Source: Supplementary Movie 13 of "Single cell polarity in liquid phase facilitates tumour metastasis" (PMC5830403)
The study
The authors examine how ezrin, actin and plasma membrane are distributed in detached, non-migrating tumour cells, and test whether this matters for attachment, adhesion, transmigration and metastasis. They call a single continuous membrane area enriched at least two-fold in ezrin a "pole".

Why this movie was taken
It belongs to the live imaging of cells landing on a substrate. One human SkMel2 melanoma cell stably expressing ezrin-GFP was detached with Versene/EDTA, kept in medium for about 1 h, then seeded on a plastic imaging slide and filmed at once. The only signal is ezrin-GFP, shown in a dark red to yellow to white lookup table, apparently with white brightest (no colour key is given). Left: reconstructed top view (x across, y up). Right: reconstructed side view (x across, z up). Each time point is a confocal stack of 50 sections over 25 µm, one stack per minute; the printed number runs from 0 to 34, evidently minutes. No scale bar.

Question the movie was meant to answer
Where is ezrin-GFP in the cell relative to the surface, and do its distribution and the cell's shape change over time?

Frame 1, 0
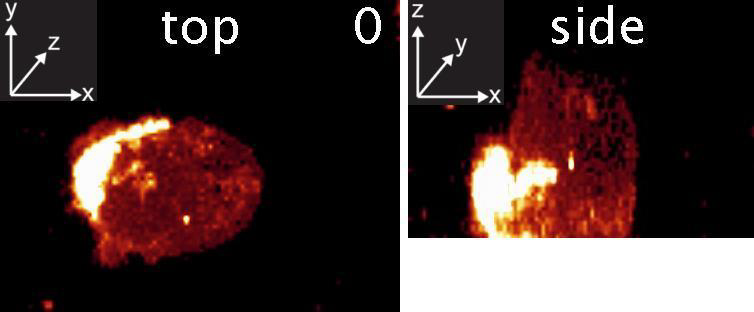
The system is a single melanoma cell meeting a surface after about an hour in suspension. Ezrin works at its cortex: in other cells, PIP2 binding and phosphorylation open the protein so that it links membrane proteins to actin filaments, while closed ezrin remains in the cytoplasm. Versene strips calcium and magnesium, releasing the cell's adhesions without digesting its surface proteins, so integrins should be able to engage once it is back in medium. The experiment asks whether an ezrin-rich cortex formed without adhesion has a preferred place relative to the substrate, and whether it survives attachment and spreading.

The cell is already strongly polarised. Ezrin-GFP is concentrated in one crescent along one flank, far above the dim signal in the rest of the cell, which probably combines cytoplasmic ezrin with a sparse cortical pool. From the side, this pole lies in the lower half and reaches the base of the stack, presumably near the plastic; the inward arm is probably the same crescent wrapping around the cell. The cell stands tall with no broad, thin skirt at its base, so it has barely spread. Since filming began after seeding, the pole probably formed in suspension, but one frame cannot show whether landing positioned it.

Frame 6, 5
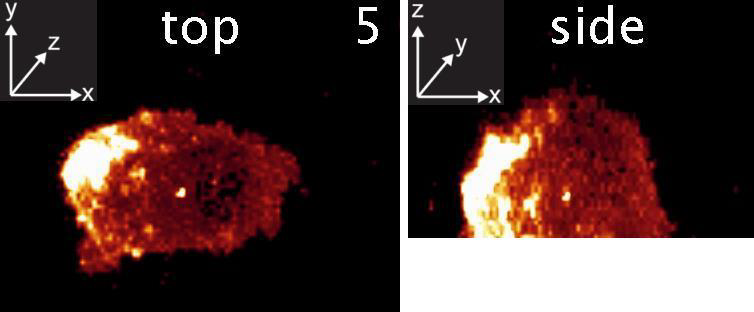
The cell has begun to spread, mainly on the side away from the ezrin pole. Within a minute, its ezrin-poor flank pushes out a blunt lobe, followed by ragged protrusions that partly retract and re-extend, and by clock 5 the outline seen from above covers about a quarter more area. The upright side turns into a slope with a wider foot. Actin-driven protrusion and new integrin contacts probably drive this, though neither is labelled; a pressure-driven bleb could explain the rounded lobes. The cell sinks below the stack from clock 4, so its apparent loss of height is not evidence of flattening.

At clocks 2 and 3 the cell's base is in view and dense ezrin runs down the flank almost to it, so the pole starts close to the substrate without being centred on the contact. The pole persists on this flank. Its long thin arm shortens into a more compact cap, while the cortex below breaks into patches near the base. Ezrin may be drawn together by cortical flow or locally released from actin and membrane; saturated signal prevents judging whether the total falls. The dim zone emerging in the opposite half is probably the nucleus, which would exclude most ezrin.

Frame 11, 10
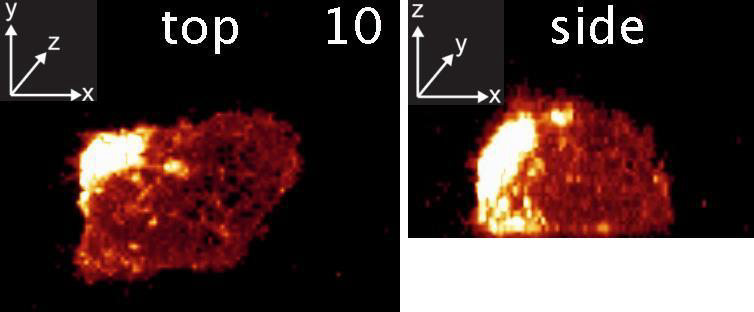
The cell keeps probing the plastic but gains little further ground, its projected area growing only about 6%. Its ezrin-poor edge changes from pointed to blunt to a narrow lobe and finally a broad, rounded front, without lasting advance, while the corner on the pole side that lacks the pole reaches outward early on. Protrusions are probably forming faster than adhesions stabilise them, with contractility rounding the cell; by clock 10 its temporary long slope has returned to a dome. At clocks 6 and 7, with the base back in view, the cell stands about as tall as at clocks 2 and 3, so it has spread sideways without clear flattening.

The ezrin pole outlasts these shape changes on the same flank. By clock 10 its densest part is a compact cap on the middle to upper flank, with patchier ezrin toward the base, so it is not concentrating at the contact surface. A smaller ezrin patch brightens on the upper cortex and finishes close to the cap's inner edge, perhaps carried by cortical flow, though local recruitment is possible. A separate bright spot travels toward the base and fades, possibly a vesicle or protein cluster.

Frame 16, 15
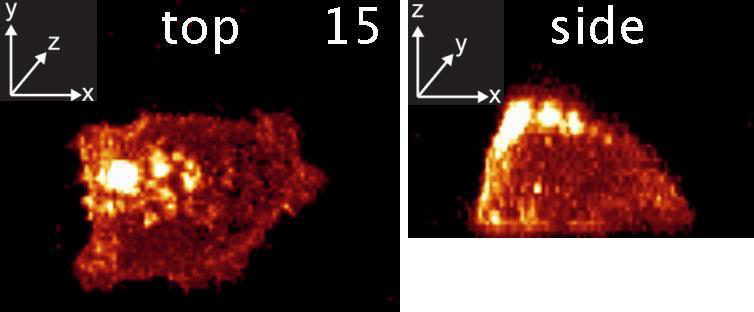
The ezrin pole moves away from the substrate, leaving the flank for the roof of the cell. At clock 11 it still runs down almost to the base. Over the next four minutes its lower part thins to a faint cortical rim while the dense remainder climbs to the summit and moves from a corner toward the midline, so from above it sits inside the cell outline. The base is in view at clocks 11 and 15, so vertical drift cannot explain this. Rolling of the whole cell is also unlikely, because the dim, probably nuclear zone and most of the outline stay in place. Actomyosin-driven cortical flow away from the spreading margin probably carries the pole, though local release of ezrin near the base would add to the effect. In many other cell types, an apical domain rich in actin and the ezrin relative moesin forms during attachment and early spreading (PMC3426669), so the roof may be a favoured site.

The pole also shrinks and breaks into patches strung along the upper cortex. This weakens the earlier idea that the satellite patch was merging into the cap. The clusters may be membrane folds or microvillus-rich areas that now share less ezrin.

Meanwhile the ezrin-poor side gains ground, ending in a pointed front and a long slope, and the cell's opposite edge holds its position, suggesting firmer adhesion.

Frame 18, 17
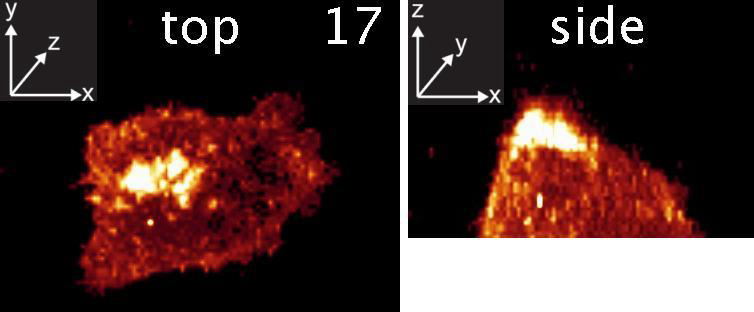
The scattered ezrin patches now gather into one lobed cap at the summit. The flank-side mass moves inward toward the smaller clusters, which stay nearly in place, and the gaps between them narrow until the side view shows a nearly continuous crown; from above it is still notched. The pole's dense tail also leaves the flank, where only a thin, patchy ezrin rim remains. Convergent actomyosin flow in the upper cortex could sweep linked ezrin together this way, although new recruitment between patches may help fill the gaps. The break-up at clock 15 was therefore temporary, and the earlier idea of merging regains support.

The ezrin-poor front still explores: its point extends into a thin process at clock 16, then gives way to a broader, ragged edge. Fine spikes on the opposite edge may be filopodia or retraction fibres. The cell's base has slipped below the stack, so ezrin at the contact surface cannot be judged here.

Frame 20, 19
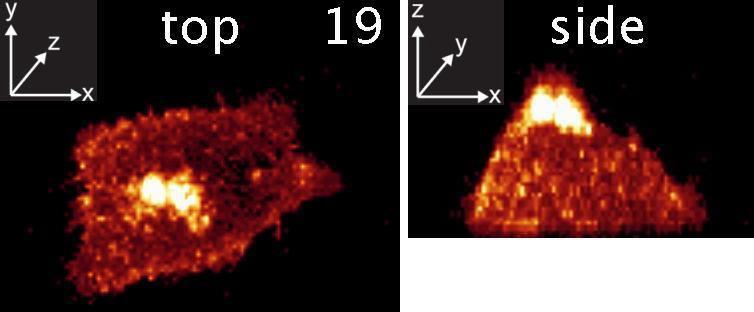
The ezrin pole finishes its move off the flank and becomes a compact cap at the peak of a now tent-shaped cell. Its flank-side edge moves inward while its far edge barely shifts, so it shortens from one side; most of this happens by clock 18. By clock 19 a narrow cleft divides the cap into two dense lobes, with a small tail. Continued one-sided cortical flow probably compacts it, while the cleft may be a membrane fold or a local gap in ezrin.

The cell's base is back in the stack, and ezrin there forms only a thin, patchy layer far dimmer than the cap. The pole is therefore opposite the substrate, with no comparable enrichment at the contact.

Both sides now slope down to a wider foot, although recapturing the base exaggerates the apparent spreading on the former pole side. The ezrin-poor front sharpens into a tapered process beside a broader lobe, suggesting that protrusion is narrowing to a few sites.

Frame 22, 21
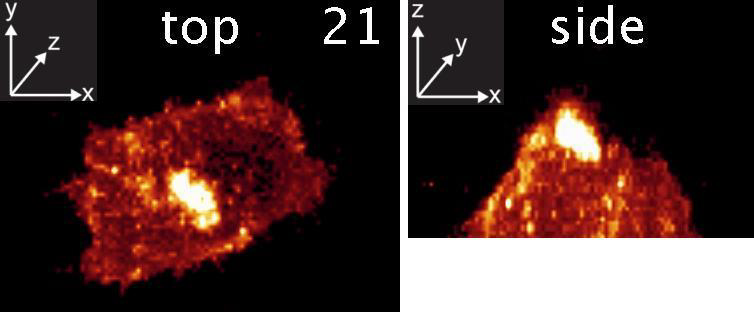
The ezrin pole closes its cleft and tightens into a single dense cap. The two lobes join within a minute into a ridge with a short tail, and by clock 21 the ridge has shortened to a compact oval. The cleft was therefore a brief gap or shallow fold, not a lasting split, although saturation could hide a remaining dip. The flank-side edge again moves inward much more than the far edge, so the cap now sits at the peak and tilts down the opposite slope, beside the dim, probably nuclear zone. This fits continued one-sided cortical flow. Patchy ezrin remains on the shoulder behind it, perhaps cortex that lagged or lost its link to the moving cap.

The tapered front process shortens and the notch beside it fills, leaving a broader, blunter front. This weakens the idea that protrusion was narrowing to a few sites. Fine spikes persist on the former pole side, one longer than before. The base has dropped below the stack again, so contact-level ezrin cannot be checked.

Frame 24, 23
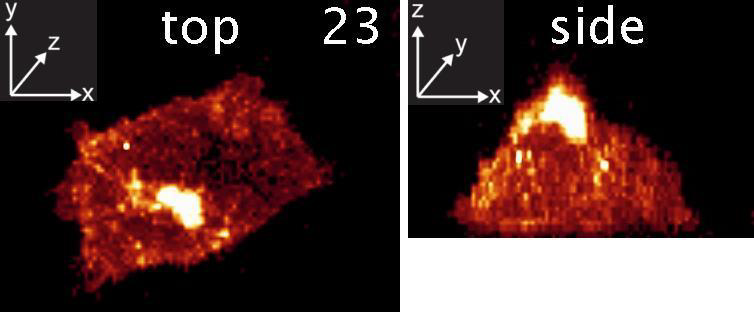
The ezrin pole stops travelling and holds at the cell's summit. It shifts slightly toward its former flank by clock 23, but the whole cell shifts that way too, so one-sided cortical flow has probably slowed or become balanced by tension from the other side. The pole rounds up at clock 22, then spreads into a short arm that joins the lagging shoulder patches. From the side it forms an arch over dimmer cell interior, supporting a cortical layer rather than an internal mass. The patches may be catching up along the cortex, or ezrin may be filling the gap. A thin ezrin streak from a corner of the former pole side points toward them, possibly a membrane fold under tension.

The cell's outline becomes angular, with straighter edges between pointed corners, as expected if contractility pulls between a few firm adhesions. With the base back in the stack, its ezrin remains dim and patchy, so the pole still lies opposite the substrate.

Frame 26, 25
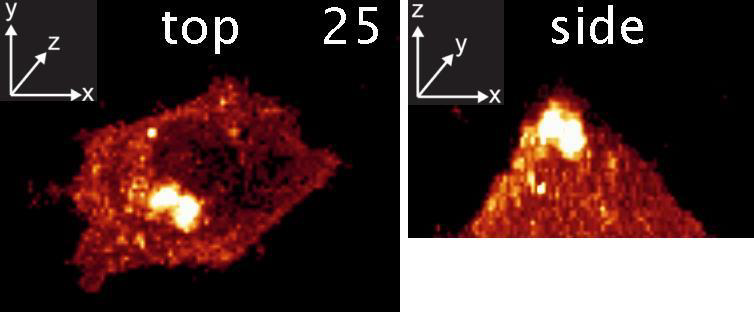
The ezrin pole stays at the summit but still shifts and changes shape within the upper cortex. At clock 24 it contracts into a short cap tilted down the front-side slope, and its arm to the shoulder patches dims. At clock 25 it swings back toward its former flank and broadens into two touching lobes. The pole was therefore not locked in place at clock 23, and the bridge to the patches was brief. Fluctuating, opposing actomyosin pulls are a likely cause, with the notch a fold or local gap in ezrin.

The cell keeps its tapered front point while one corner on the former pole side retracts and its neighbour ends as a blunt lobe, so not every corner is firmly anchored. Faint spikes persist between them. A small ezrin spot recurs at mid-height and ends beside the clearer, probably nuclear zone; it may be a vesicle or cluster, if it is the same spot. The base lies below the stack again, so contact-level ezrin cannot be judged.

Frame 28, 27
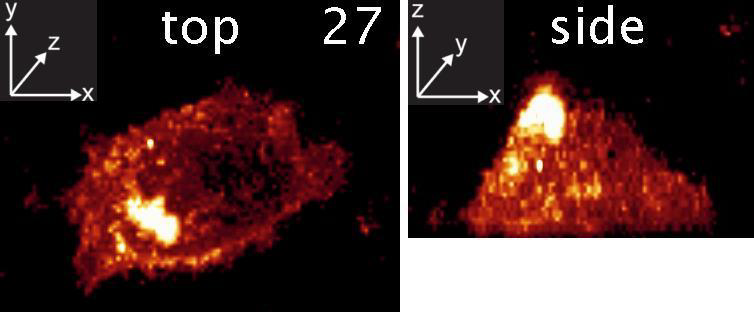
The ezrin pole keeps travelling within the upper cortex and ends well toward its former flank. At clock 26 it tilts down the front-side slope in side view, but from above it has moved toward one lateral margin rather than toward the front. By clock 27 it has shifted farther toward the former flank and spread a ragged arm to the edge of that slope, while the cell itself barely moves. Together with the shift at clock 25, this looks like one excursion in steps rather than repeated swings. A temporary excess of actomyosin tension on the former-flank side could pull it, though nothing here reports tension. Ezrin patches also brighten on the former pole side, one at mid-height; they may be fragments shed from the pole or local recruitment, as nothing visibly links them to it.

At the front, the taper extends slightly, then broadens into a thick, blunt lobe, so the tip is still exploring. The rear blunt lobe sharpens into a pointed corner, and a thin ezrin line brightens along the edge between it and the front, perhaps cortex under tension.

The small ezrin spot persists at nearly the same lateral position, suggesting a single cluster or vesicle. The base is back in view and its ezrin is still dim and patchy, so the pole remains opposite the substrate.

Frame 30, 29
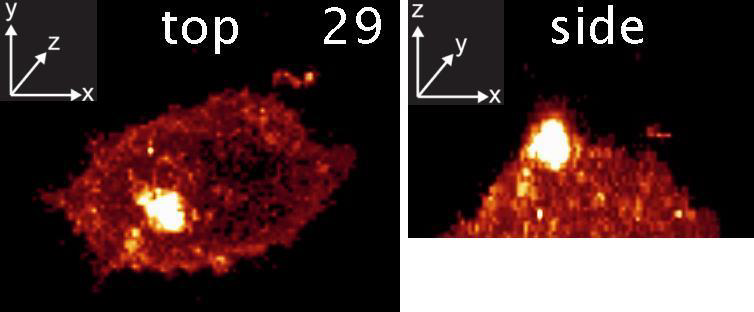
The ezrin pole gathers back into one compact knob at the summit. At clock 28 its dense core stands upright while its flank-side arm dims to a loose fan, trailing a string of ezrin down the former flank. By clock 29 the knob is rounder and the string has broken into patches. This corrects my clock 27 remark that nothing visibly links the flank patches to the pole: a strand briefly does. It could be cortex drawn toward the pole or a tail shed as it contracts. The pole's travel toward its former flank has stopped; it edges back slightly toward the front by clock 28 and then hardly moves. Saturation prevents judging whether it gains ezrin.

The former pole side puts out a new pointed process by clock 28 and keeps it, while neighbouring corners shrink or round off. At the front, the blunt lobe narrows and the notch beside it fills, leaving a more spindle-shaped outline, perhaps reflecting tension between opposite attachments.

The small ezrin spot moves sideways and returns, ending farther below the pole, as a mobile vesicle or cluster might. The base drops below the stack, hiding contact-level ezrin.

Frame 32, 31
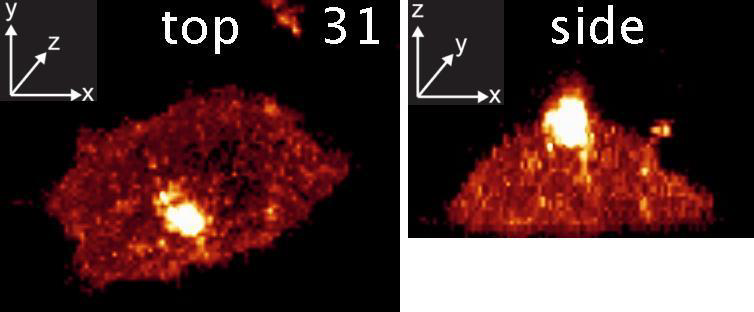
The ezrin pole now travels back toward the front. Over two minutes it recovers most of the ground it had lost toward the former flank, with the larger step after clock 30, while the front edge and the cell body draw slightly the other way, so it moves within the cell. At clock 30 it arches at its former-flank side; by clock 31 this becomes a side lobe, and a narrow ezrin strand hangs from the opposite side. Meanwhile the older flank patches fade. The strand may be a taut fold or a cortical tether, as if changing actomyosin pulls were remodelling the pole's edges.

The former pole side exchanges its long central point for broader corners, the lower one becoming a wide lobe, so protrusion is spreading along that edge. The cell's slopes look rounder, but its peak stands as far above the base as at clock 27, so it has not flattened. With the base in view, contact-level ezrin is still thin and patchy, leaving the pole opposite the substrate.

The small ezrin spot, if it is the same one, has risen to the pole's lower edge.

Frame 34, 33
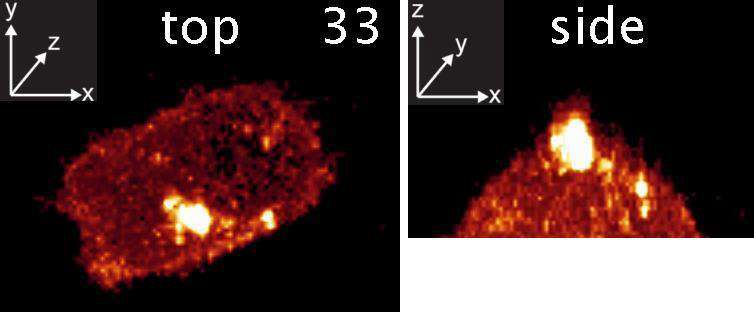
The ezrin pole holds at the summit, moving only slightly farther toward the front, while smaller ezrin patches strengthen on the front-side slope. The pole keeps its side lobe, which becomes more distinct by clock 33, and the strand hanging from its front side is replaced by a shoulder patch. A streak brightens along one lateral margin at clock 32, then condenses into a spot, with fainter patches between it and the pole. Local ezrin recruitment or a cortical fold could explain this, although attached debris is possible. The scattered spots at clock 32 are probably not all in the cell, since bright material floating beside it overlaps that region in side view. The patches remain far smaller than the pole, so one dominant pole persists.

The tapered front extends a thin tip at clock 32, then retracts into a blunt edge with fine spikes, suggesting that the process was weakly anchored. A spike on the former pole side also shortens. The base drops below the stack, so neither foot width nor contact-level ezrin can be judged.

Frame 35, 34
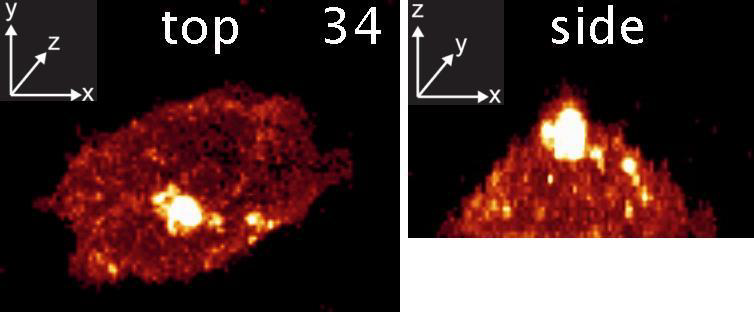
The ezrin pole ends the movie at the summit, still one dominant cap opposite the substrate. In the last minute it backs slightly toward its former flank, a little more than the cell body does, keeping its side lobe. The shoulder patch moves the same way. The marginal ezrin now peaks farther inward and upslope, nearer the pole, but a dimmer patch remains close to the old place. Renewed cortical flow toward the summit would fit, and makes attached debris less likely, but part of the shift could be one patch fading as another brightens. Nothing fuses yet.

The front again extends a tapered process and the former pole side sharpens to a point, giving a spindle-like outline with a wider foot. Because the cell sits higher in the stack, some of this is probably low-lying edge coming back into view.

Over 34 minutes, then, the pole moved from flank to roof while the cell attached and partly spread, and it became smaller and more compact without disappearing. The timing links this to spreading but does not show that attachment caused it, and saturation leaves the total amount of ezrin unknown.

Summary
Ezrin links plasma membrane to cortical actin, so an ezrin-rich pole marks a specialised patch of cortex. This melanoma cell enters the movie with one such pole already present: at clock 0, ezrin-GFP forms a crescent low on one flank of a tall, barely spread cell. By clock 5 the cell spreads mainly from its ezrin-poor side, then probes with little lasting advance until about clock 10. Between clocks 11 and 15 the pole leaves the flank for the roof and breaks into patches, while the opposite side slopes outward. The patches gather at the summit by clock 17 and form a single compact cap by clock 21. Actomyosin-driven cortical flow probably carries the pole, though actin and myosin are unlabelled; whole-cell rolling is unlikely because the probable nucleus and most of the outline stay in place. From clock 24 to 27 the cap travels toward its former flank, then returns by clock 32, while the cell becomes angular and then more spindle-like. At clock 34 one dominant cap remains, with small satellite patches on the front-side slope.

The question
The movie answers this clearly for this cell's changes in ezrin distribution and shape, but only partly for the cause. Ezrin starts on a flank, running almost to the cell's base (clocks 2, 3 and 11, base in view), climbs to the roof (clock 15) and then lies opposite the substrate (clocks 19–34). Clocks 19, 23, 27 and 31 are the best evidence, because the base is in view and its ezrin is thin and patchy. Comparing clocks 2 and 31, both with the base in view, the cell's projected area grows by about half while its peak stays about as high; it changes from an upright form to a tent as the front-side roof sinks. The saturated area falls to roughly a third in the top view and under half in the side view, mostly by clock 15, while the body signal dims only about a tenth, so the dense zone shrinks although total ezrin is hidden by saturation.

The companion movies support a link with spreading. A cell landing on endothelial cells also carries a low pole to its summit as it spreads, then disperses it (Supplementary Movie 14), whereas a cell attached by its pole stays rounded and keeps the pole low for about 26 minutes (Movie 12). Unattached cells can keep poles for hours (Movie 4). These are single examples, so attachment as the cause remains an inference. Many other cell types form an apical domain rich in actin and moesin, an ezrin relative, while adhering (PMC3426669).

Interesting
1. The cell spreads first from its ezrin-poor side (clocks 1–5). The ezrin-rich cortex may resist protrusion, or this side may simply have touched first. Timing is clear, cause uncertain. Test many landings with different pole orientations, and compare phosphomimetic with non-phosphorylatable ezrin.

2. The pole breaks into patches and regathers (clocks 12–21). Its parts may stay linked through a contracting cortex, or ezrin may exchange and rebind. The sequence is fairly certain, flow only probable. Test by photoconverting part of the pole, imaging actin and myosin, and inhibiting myosin II during the climb.

3. The summit pole makes one slow excursion within the cortex (clocks 24–32), moving while the cell body hardly does, and late patches shift toward it (clock 34). Opposing pulls from adhesions might drive this. The excursion is well supported; the convergence rests on one interval and is tentative. Test with faster, unsaturated imaging alongside membrane and adhesion markers, then laser-cut the cortex on one side of the pole.

